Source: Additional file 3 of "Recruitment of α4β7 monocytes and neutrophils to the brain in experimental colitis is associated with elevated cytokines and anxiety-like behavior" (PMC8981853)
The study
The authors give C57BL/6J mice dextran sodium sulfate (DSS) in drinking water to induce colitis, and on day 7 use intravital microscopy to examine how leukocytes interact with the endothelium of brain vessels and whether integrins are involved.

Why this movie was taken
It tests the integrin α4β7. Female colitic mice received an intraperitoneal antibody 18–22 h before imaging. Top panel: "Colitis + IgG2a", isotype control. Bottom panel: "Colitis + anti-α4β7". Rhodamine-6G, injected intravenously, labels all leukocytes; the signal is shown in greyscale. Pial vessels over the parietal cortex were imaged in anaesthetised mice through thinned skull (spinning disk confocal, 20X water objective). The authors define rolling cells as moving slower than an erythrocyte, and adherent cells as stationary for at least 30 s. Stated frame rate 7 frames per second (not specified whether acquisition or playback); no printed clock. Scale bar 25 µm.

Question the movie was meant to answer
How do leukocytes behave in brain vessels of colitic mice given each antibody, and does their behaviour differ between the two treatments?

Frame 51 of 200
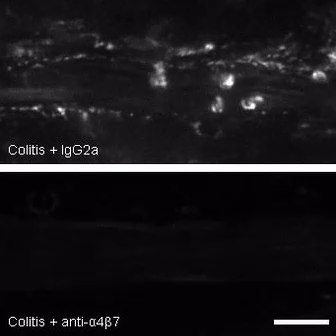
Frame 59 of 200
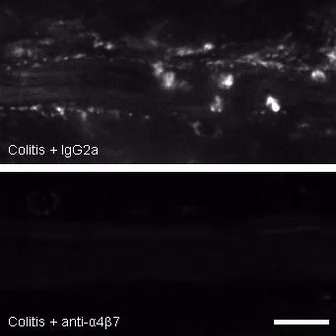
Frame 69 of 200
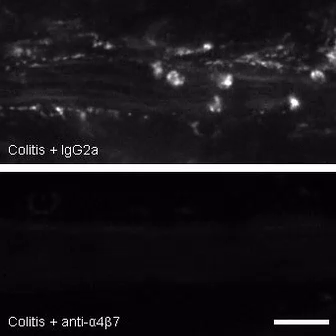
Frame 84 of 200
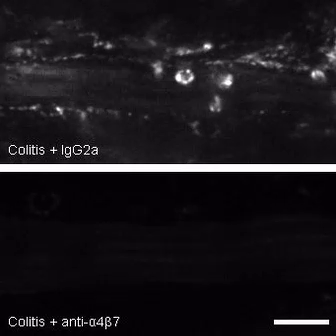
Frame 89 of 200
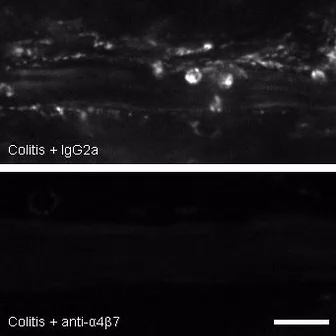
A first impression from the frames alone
Passing leukocytes repeatedly become visible in the lee of attached cells, and one is caught there. Seen: a fast cell probably entering at frame 44 appears as a sharp roller just beyond a held cell at frames 47-48. Blurred, roughly cell-sized signals also appear just downstream of attached cells at frames 59, 173 and 198. A slowed cell slips past the main roller at 61-63, and hazy signal bends round the central held cell at 89. A cell must slow to look compact at this exposure, so these are probably brief decelerations. Known: adherent leukocytes can capture others through L-selectin/PSGL-1, and obstacles create low-shear pockets. Inference: each held cell may seed further contacts, so a small loss of first adhesion after integrin blockade could be amplified. Only one of these events becomes sustained rolling.

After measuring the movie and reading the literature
Passing blood cells briefly slow behind stuck ones
In brain vessels of two mice with colitis, fast white blood cells repeatedly seemed to slow for a fraction of a second just downstream of cells already attached to the wall, but only one went on to roll, and the movies cannot say whether stickiness or the local flow caused it.

The tests that would settle the cause, faster imaging, selectin blockade, inert beads and a count of cells that pass unaffected, cannot be done with these files. What can be tested is where passing cells become visible.

White blood cells in these brain vessels mostly pass as streaks. In the isotype-treated colitis vessel some become compact just behind cells attached to the wall. At frames 61-64 a cell drifts at about 29 µm/s beside the main roller, just past a held cell, then jumps about 25 µm in one frame. At 173 a bright head sits behind the same held cell with a dimmer tail running downstream in the same exposure, so it paused and left. At 47 light straddles a held cell near the opposite wall, and from 48 a roller continues at about 10 µm/s. That cell was already compact at the left edge at 44, so it may not have been free.

With rollers masked automatically, 8 of 17 transient episodes fall just downstream of a held cell, against 2.3 expected; upstream, 5 against 4.1. Confined to the stretch with held cells the excess is 8 of 15 against 4.0, p=0.03. Hand-marked tracks gave a stronger result that I do not rely on. Nine of the 17 are not in a lee, and four of those are streaks or signals at the front of the right-hand held cell.

The same windows applied to Additional file 2 gave 11 of 13 against 3.0, but six of the eleven are behind one held cell and a stricter threshold leaves four events. Heads with tails are plain there at 76 and 135. So the pattern repeats in a second vessel, on few anchors. Panels without attached cells are too dim to be controls.

Slower fluid behind a bump, brief cell-to-cell bonds, and sticky wall all remain possible. Amplified recruitment is not supported: there was one sustained capture, and another sustained roller began with no attached cell in view.

The source paper counts rolling and adherent cells; Figs 2 and 3 show no positions, and its discussion credits endothelial MAdCAM-1. Secondary capture through L-selectin is established, and downstream capture is described for tumour cells and platelets behind adherent neutrophils. What is left is a probable new setting for a known process, with most contacts apparently failing.

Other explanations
1. Flow obstruction without adhesion, about 35%. For: most events last 1-3 frames and end in re-acceleration; streaks bend round held cells at 64 and 89. Against: about 29 µm/s held over three frames (61-63), then about 170 µm/s, is large for a streamline effect alone; not separable here.
2. Sticky patch of wall shared by anchor and passer, about 20%. For: held cells cluster at x 150-330; the excess shrinks when the null is confined there (8 of 15 against 4.0, p=0.03); compact cells occur at the left edge without anchors. Against: no matching upstream excess.
3. Focus, halo flicker or streaks cut by a held cell, about 15%. For: weak events 136 and 184; streaks end at the right-hand held cell at 61, 87, 174. Against: focus cannot make a blob that moves 9 px per frame, or a head with a tail.
4. Fragments or platelets, about 5%, possible for 24-25 here and 12-13 in file 2.
Rivals 1 and 2 can co-exist with the main reading, so figures overlap.

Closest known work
Nearest opened: PMC5437312 (passages): neutrophils in flow use L-selectin/PSGL-1 to tether to neutrophils already rolling, then transfer to the surface; says secondary tethers in vivo may matter more in larger venules. Same: a passer slowed by an attached cell. Differs: flow chamber, molecule identified, no brain or colitis.
PMC8113856 (opened, passages): review describing secondary capture of neutrophils by rolling or arrested ones through L-selectin/PSGL-1.
PMC3281875 (opened, passages): moving tumour cells are captured on the downstream side of an adherent neutrophil, not upstream or lateral; lower drag modelled. Same downstream bias; differs in cell type, in vitro.
PMC6828708 (opened, passages): platelets aggregate downstream of adherent neutrophils in inflamed venules; platelet capture on inert bumps and movement to their downstream face. Differs: platelets, stable aggregates.
PMC2193449 (Eriksson 2001, secondary capture in vivo by title): not in the open collection, not read.
Left as new: only the setting (pial vessels in colitis) and position counts for brief, mostly unproductive slow-downs.

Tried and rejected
Sliding-median detector mixed rollers with transients; replaced. Frame-level p values are inflated by correlated frames; replaced by episodes. Hand-marked tracks gave 8 of 10; automatic masking, run as a check, gave the weaker 8 of 17 and removes the 47-48 capture and the 118 event behind the roller, so those rest on viewing. A streak-counting gate found only 3 frames although many streaks are visible by eye, so it was insensitive and not used as a denominator. In file 2 most new tracks viewed were released adherent cells or rollers passing held cells, not captures. Zero transients in dim panels not taken as absence.

